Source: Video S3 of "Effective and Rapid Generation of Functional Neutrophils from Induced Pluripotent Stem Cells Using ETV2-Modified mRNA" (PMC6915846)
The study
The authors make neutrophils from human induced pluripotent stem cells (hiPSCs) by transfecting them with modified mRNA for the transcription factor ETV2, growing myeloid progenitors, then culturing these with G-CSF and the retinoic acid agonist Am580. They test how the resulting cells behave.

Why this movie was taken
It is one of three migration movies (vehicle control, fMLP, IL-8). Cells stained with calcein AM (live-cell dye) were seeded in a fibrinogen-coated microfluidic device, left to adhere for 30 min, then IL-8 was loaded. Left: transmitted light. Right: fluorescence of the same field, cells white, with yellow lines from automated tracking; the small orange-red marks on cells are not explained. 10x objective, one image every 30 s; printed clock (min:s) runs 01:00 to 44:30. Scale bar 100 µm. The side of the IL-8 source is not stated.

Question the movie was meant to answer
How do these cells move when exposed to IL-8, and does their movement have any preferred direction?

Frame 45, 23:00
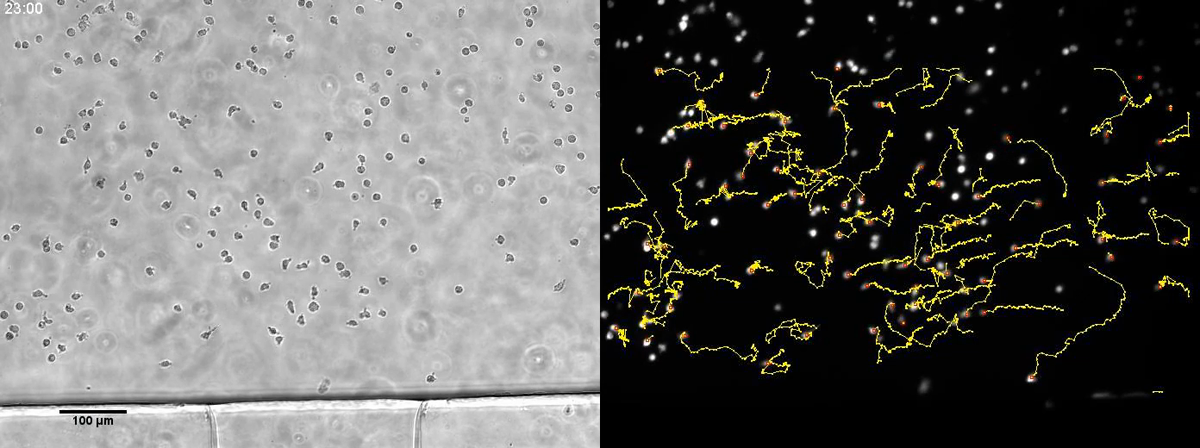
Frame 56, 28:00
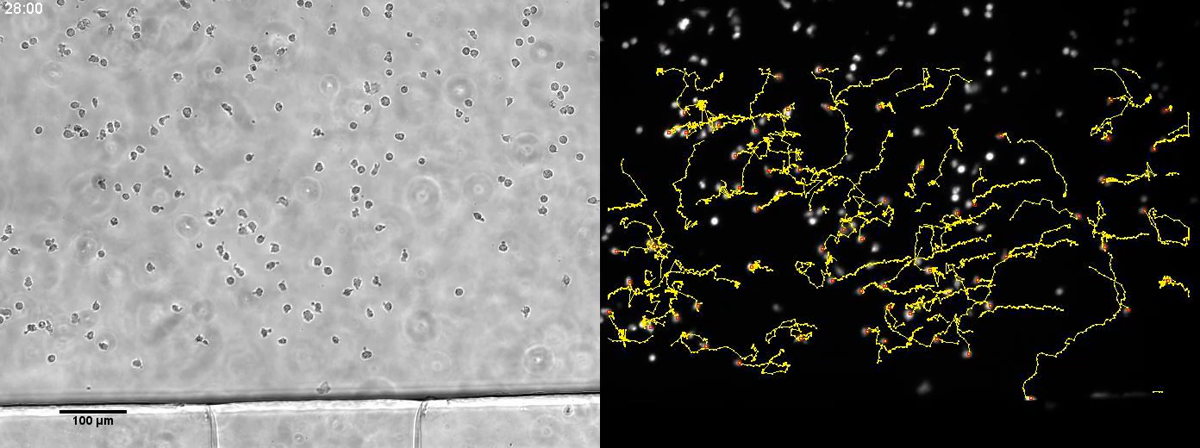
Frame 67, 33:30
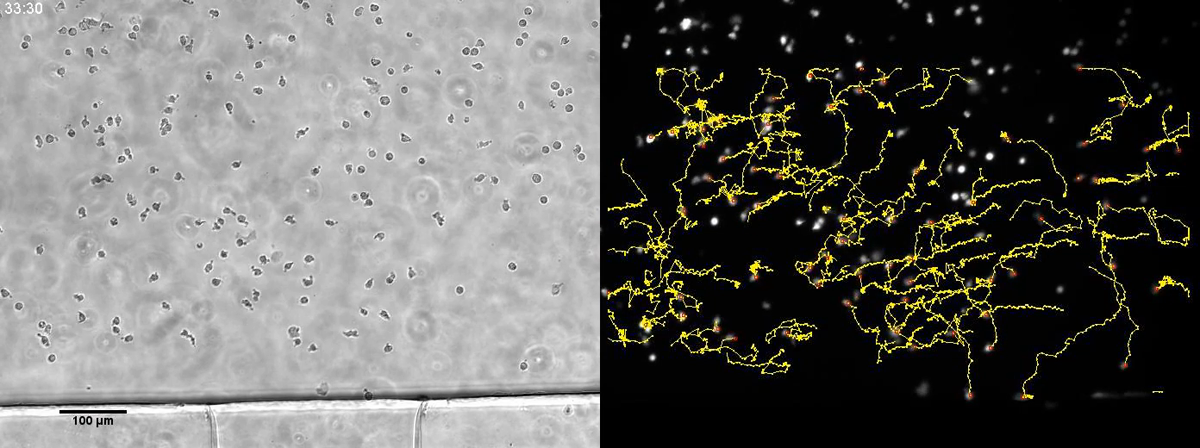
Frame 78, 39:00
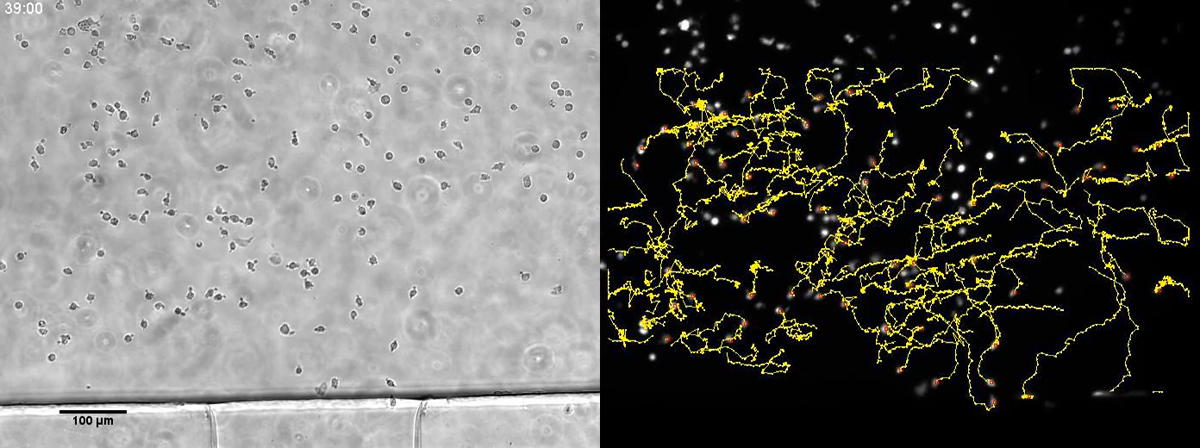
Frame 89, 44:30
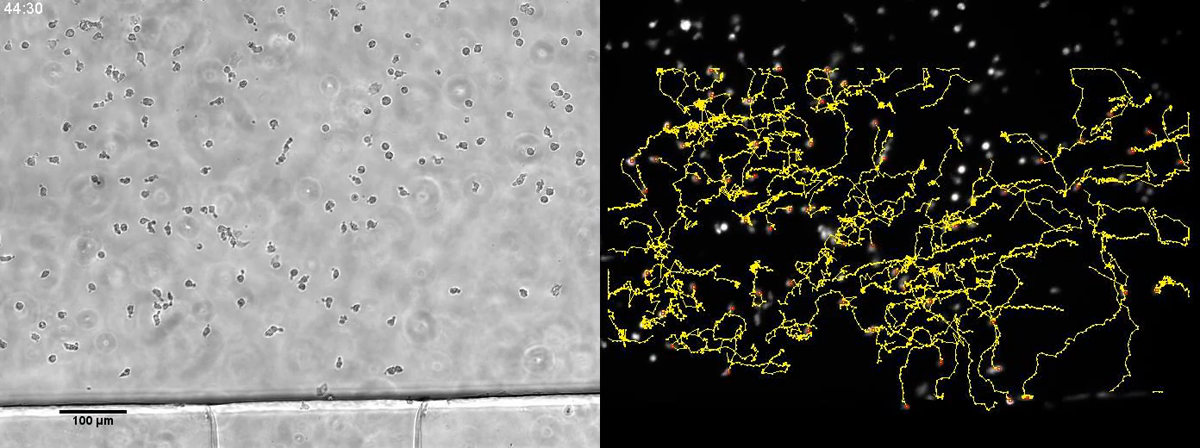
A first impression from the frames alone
The late clump forms on top of one dim, slow cell, as if that cell seeds a small swarm. Seen: about five polarised cells come together at 40:30-43:00. Their meeting point matches the position a dim, compact, untracked cell already held at 36:30-39:00. Several arrive in a loose file from the right and one from the side away from the wall, at a time when the population has no common heading. Known: in tissue, neutrophil swarms often start at a damaged or dying cell and are amplified by LTB4. Inference: the dim cell may be stressed or leaking and act as a local source. Chance contact with a sticky, slow cell remains possible.

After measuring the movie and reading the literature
A small neutrophil clump, no dying seed shown
In one event in one movie, about five stem-cell-derived neutrophils gather at about 41 minutes beside a dim, slow cell, but that cell crawls, keeps its dye about as well as the average cell, and cannot be shown to have drawn the others in.

Neutrophils in wounds sometimes swarm around one arrested or dying cell. The first reader saw a possible miniature: a dim, slow cell (D) seeding a clump at about 41 min. The deciding tests, a death dye and a block of LTB4 signalling, cannot be run on this movie, so any cause is untested.

The clump is real: one event in one movie. Separate cells at frame 79 join by frame 82 into about four single-cell areas, with about five cells visible and gaps by frames 87-89. Cells came from several sides. D was there first, 11-15 µm left of the centre.

D is not the inert cell that the stills suggested. It was round and moved about 95 µm leftward, stalled near frame 50, then became polarised with a tail. Wound pioneers in zebrafish stop and round up instead. D fades gradually and stays at 0.70-0.83 of the median of isolated cells through frame 70. In a smaller comparison it kept less signal than 21 of 24 round cells, many near saturation. Nothing shows damage, and nothing rules it out.

Did neighbours home in? Before contact they moved inward at 2.4 µm/min on average, but by distance only 4 of 7 ended nearer, 2 moved away and 1 was unchanged. This is a high score: D's detected track ranks third of 231 slow-cell reference points in this movie, and 0 of 405 in the fMLP movie match it. A simple same-time comparison found 0 of 71 as high. Yet 2 other points in this movie and 2 of 154 in the random-migration movie reach it, and D was picked because a clump formed there. The nearest shell shows no detectable inward motion. Rotating tracks gives p=0.03 at D alone; the whole-movie version favours chance but is too broad to trust. A pull of 1-2 µm/min would be missed.

Clumping is not special to D. Objects above four cell areas recur from frame 23 on, and a larger one stands higher in the field in frames 73-81. It lies beside a flattened translucent cell, whereas a second such cell nearby stays almost bare until the end.

The paper measures chemotactic index and velocity only; neither the text searched nor Figure 4 treats clumps. Loose and transient neutrophil clusters are known. I judge chance contact most likely (65%), weak mutual attraction possible (24%) and a dying seed unlikely (6%).

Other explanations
1. Mutual short-range attraction or adhesion between activated cells, no special seed: about 24%. For: the rank of 3 in 231, 4 of 7 neighbours approach, contact lasts from frame 82 to the end. Against: 2 of 7 leave, no near-shell excess, gaps open late. Untested: no inhibitor.
2. D is stressed or dying and seeds a swarm: about 6%. For: it was there first and slow for the last 12 min or so before contact; the clump forms beside it; D retains 0.52 of its signal against more in 21 of 24 other followed round cells, many of them near saturation. Against: D fades in step with the population median, gradually with no sudden loss; it turns polarised instead of rounding up; the clump stays at about five cells. Untested: no death dye.
3. A shared heading that funnels cells together: about 4%. Against: arrivals from several sides.
4. Focus, projection or splicing artefact: about 1%. Against: both channels show it and no splice falls at these frames.
Internal contrast (2 cells, state unknown): two flattened translucent cells appear by frames 62-66 near (245,237) and (276,255). Neutrophils gather beside one; the other stays almost bare until about frame 89. One of two fits seeding, one does not.

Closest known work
Nearest: PMC8298094 (opened, passages). Zebrafish tail wound; a single pioneer neutrophil stops, rounds up and becomes the swarm centre, and excludes propidium iodide; transient clusters under 1 h are also described. Same: a slow cell first, then a cluster. Differs: tissue wound and growing swarms; D goes from round to polarised and the clump stays small.
PMC7372224 (opened, passages). Zebrafish; contact with necrotic tissue triggers calcium signals that spread through a growing cluster via connexin-43; dying neutrophils are few and typically leave the cluster. Differs: wound, reporters.
PMC8764451 (opened, passages). Human neutrophils make cell contacts after bacteria plus fMLP, and the authors suggest LTB4 produces loose clusters. Differs: bacteria and primary cells.
PMC4965216 (search abstract only). Homotypic neutrophil aggregation and CD13.
Left as new: at most, that small loose clumps occur among iPSC-derived neutrophils in IL-8; no mechanism.

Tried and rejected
Texture thresholding that picked up out-of-focus rings was replaced by a sharper detector, which still misses some touching cells and keeps some rings. The simple radial comparison favoured inward bias at D; it is kept as evidence but not as proof, because the point was selected after the clump was seen. The whole-movie rotation null is miscalibrated (too broad) and is not relied on. Fading against round cells suggested faster loss in D, but bright cells there are near saturation; the population comparison shows none, with the caveat that the measured cells change over time. It stopped before frame 78. Checks (import error) and 23 (no output) gave nothing. Not done: whether other high-scoring reference points also ended in clumps, and hand tracking of every joiner inside the clump.

